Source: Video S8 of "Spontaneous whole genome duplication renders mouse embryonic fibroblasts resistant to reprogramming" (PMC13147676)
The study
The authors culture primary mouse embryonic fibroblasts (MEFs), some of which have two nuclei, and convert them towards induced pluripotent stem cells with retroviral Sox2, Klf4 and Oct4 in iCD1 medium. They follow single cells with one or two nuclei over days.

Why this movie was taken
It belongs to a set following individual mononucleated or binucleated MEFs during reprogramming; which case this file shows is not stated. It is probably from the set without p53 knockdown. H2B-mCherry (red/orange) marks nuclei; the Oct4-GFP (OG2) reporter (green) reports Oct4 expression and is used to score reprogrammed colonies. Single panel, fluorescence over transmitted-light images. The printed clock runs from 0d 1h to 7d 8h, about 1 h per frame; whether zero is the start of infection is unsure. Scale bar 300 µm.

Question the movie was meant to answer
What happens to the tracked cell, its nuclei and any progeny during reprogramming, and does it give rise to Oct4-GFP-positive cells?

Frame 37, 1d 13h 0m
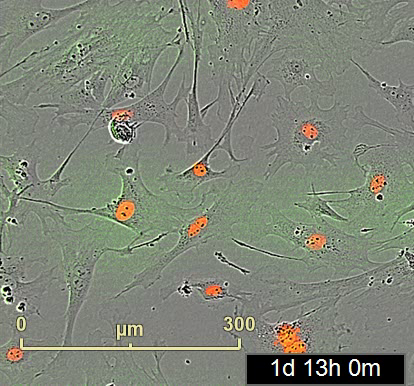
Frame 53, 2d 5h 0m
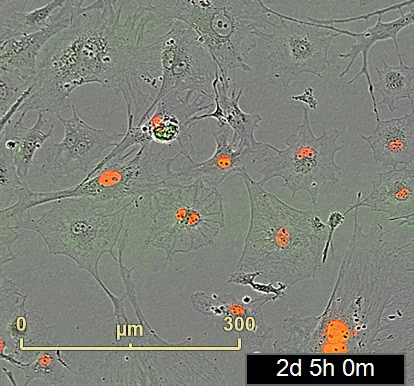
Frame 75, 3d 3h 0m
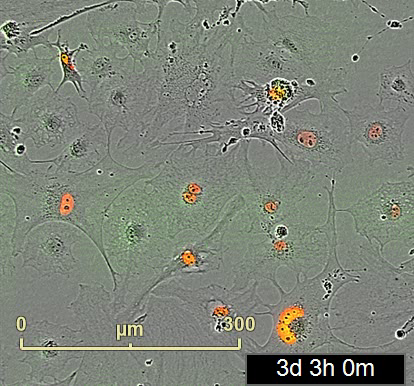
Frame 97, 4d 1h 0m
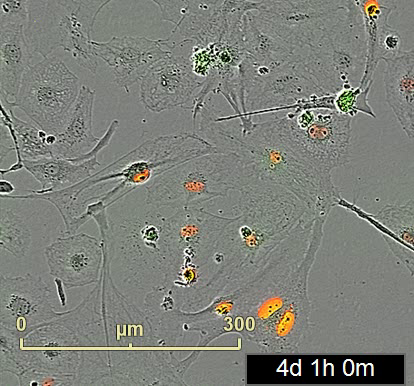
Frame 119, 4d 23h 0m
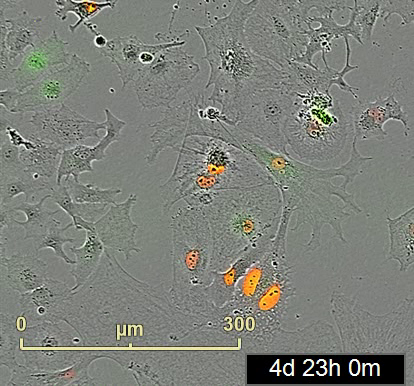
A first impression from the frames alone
A binucleated fibroblast rounds up, returns with two giant nuclei and does not divide for more than five days. Frames: two large abutting nuclei in a spread cell (1d 10h), a refractile sphere (1d 11h), two rounded labelled bodies (1d 12h), lumpy chromatin with respreading cytoplasm (1d 13h), then two very large nuclei in one cytoplasm from 1d 21h to 7d 8h with nucleoli intact. Established: failed cytokinesis raises ploidy and centrosome number and can trigger p53-dependent arrest. Inference: this is a second round of genome doubling in a cell that was already binucleated, followed by durable arrest or very slow cycling without death. No H2B-positive colony comes from it. Caveat: the overlay hides the cell around 1d 16-18h, so a lost daughter is possible.

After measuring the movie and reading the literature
A two-nucleus cell seems to fail division again
One mouse fibroblast that already had two nuclei rounded up, formed two joined bodies, flattened back into one cell with two very large nuclei, and was not seen to divide in the following five days.

The tests that would settle ploidy, furrow regression and arrest (DNA content, a membrane marker, minute-scale imaging, EdU, p21) cannot be run on this file. What can be seen is one event in one cell.

The cell beside the clock is a bystander in the Case 4 movie of Fig. 2B; clock zero is day -2, start of infection. It has two abutting nuclei through the first day. Their area grows from about 600 to about 1,050 px. At 1d 11h it is a refractile sphere, at 1d 12h two condensed bodies joined by a waist, at 1d 13h one respreading mass. The nuclei are fully hidden at 1d 16h to 1d 18h. Two large apposed nuclei and small fragments then appear.

Did half the cell leave? The display signal is clipped in about a third of nuclear pixels, but it detects halving: the tracked binucleated cell divides at about 4d 0h and each daughter has about half the parental value. Our cell has about 0.87 of its peak in the first clear frames, and no new bright cell appears in view. One measurement goes the other way. Over the next hours the sum falls, without visible mitosis, to 91-116k, and later stays at 97-143k, near the 94-116k of the first 20 hours. Change in nuclear shape can explain this, but the later frames do not demonstrate a doubled genome.

A second failed cytokinesis remains the best reading (0.68). Slippage and loss of one product are the main rivals. No rounding is seen in the frames examined for 131 h; arrest, p53 and centrosomes are untested. Of two binucleated cells followed through mitosis in this movie, one failed and one divided, so binucleation alone explains neither outcome.

The paper reports first-round cytokinesis failure, 8N cells and four fates, one of them lasting binucleation. It does not describe repeat failure in the parts I read. None of five other movies gave a second example, on sparse viewing. The event is known elsewhere: with asbestos, 32-44% of human binucleated cells entering bipolar mitosis failed again. Published work disagrees on whether failed division by itself arrests fibroblasts.

This is therefore a single, incidental case of a known event in a new setting. Its use is a caution: a cell scored as keeping two nuclei may have tried to divide and failed.

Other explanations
1. Slippage or transient rounding without chromosome segregation (0.14). For: lumpy chromatin, fragments, later nuclear signal near the starting level. Against: two separated condensed bodies at frame 36.
2. Multipolar or partial division with one product lost under the overlay or below the crop (0.10). For: frames 40-42 concealed; later signal not doubled. Against: two nuclei remain, no halving at frames 47 and 56, no new bright cell in the visible field at frames 36-62.
3. Complete division with daughters lying together or re-fusing (0.05). Against: one spread cytoplasm and one granular centre for days.
4. Identity swap under the overlay with another bright cell (0.03). Other bright multinucleated cells exist; against: it leaves and re-enters the overlay at a similar place within hours.
For the long quiescence: p53-linked arrest, crowding or medium, and slow cycling are not separated here.

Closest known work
Nearest: PMC5355243 (opened): live imaging of human bronchial and mesothelial cells names cytokinesis failure from mitoses of binucleated cells; with chrysotile, 32% and 44% of binucleated cells entering bipolar mitosis failed again. Same event. What is left as new here: one instance in a mouse embryonic fibroblast without an added cytokinesis inhibitor or asbestos, during factor infection, with a follow-up of 131 h.
PMC13147676 (source, opened): first failure and lasting binucleation; no repeat failure.
PMC3343085 (opened): octoploid binucleated human mammary cells from abortive cytokinesis; other cell type and cause.
PMC5287111 (opened): cytokinesis failure activates PIDDosome, p53 and p21; a possible mechanism, untested here.
PMC4505553 (opened): binucleated fibroblasts in vimentin-mutant mice; a subset re-enters the cycle.
PMC554097 (opened): failed cytokinesis alone did not arrest primary human fibroblasts; speaks against automatic arrest.

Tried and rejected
Display sum as DNA content: rejected (clipping, shape dependence); kept only as a rough halving test. Search for a lost bright daughter in the visible field, frames 36-62: none, but hidden areas cannot be searched. Second example in MOESM7: its large lumpy nucleus resolves into two without rounding, so not one. Giant cell in MOESM9: appears to die; its binucleated neighbour persists without rounding in the frames viewed. Drift by phase correlation: unreliable. Duplicate frames: only 176-177 near-identical.

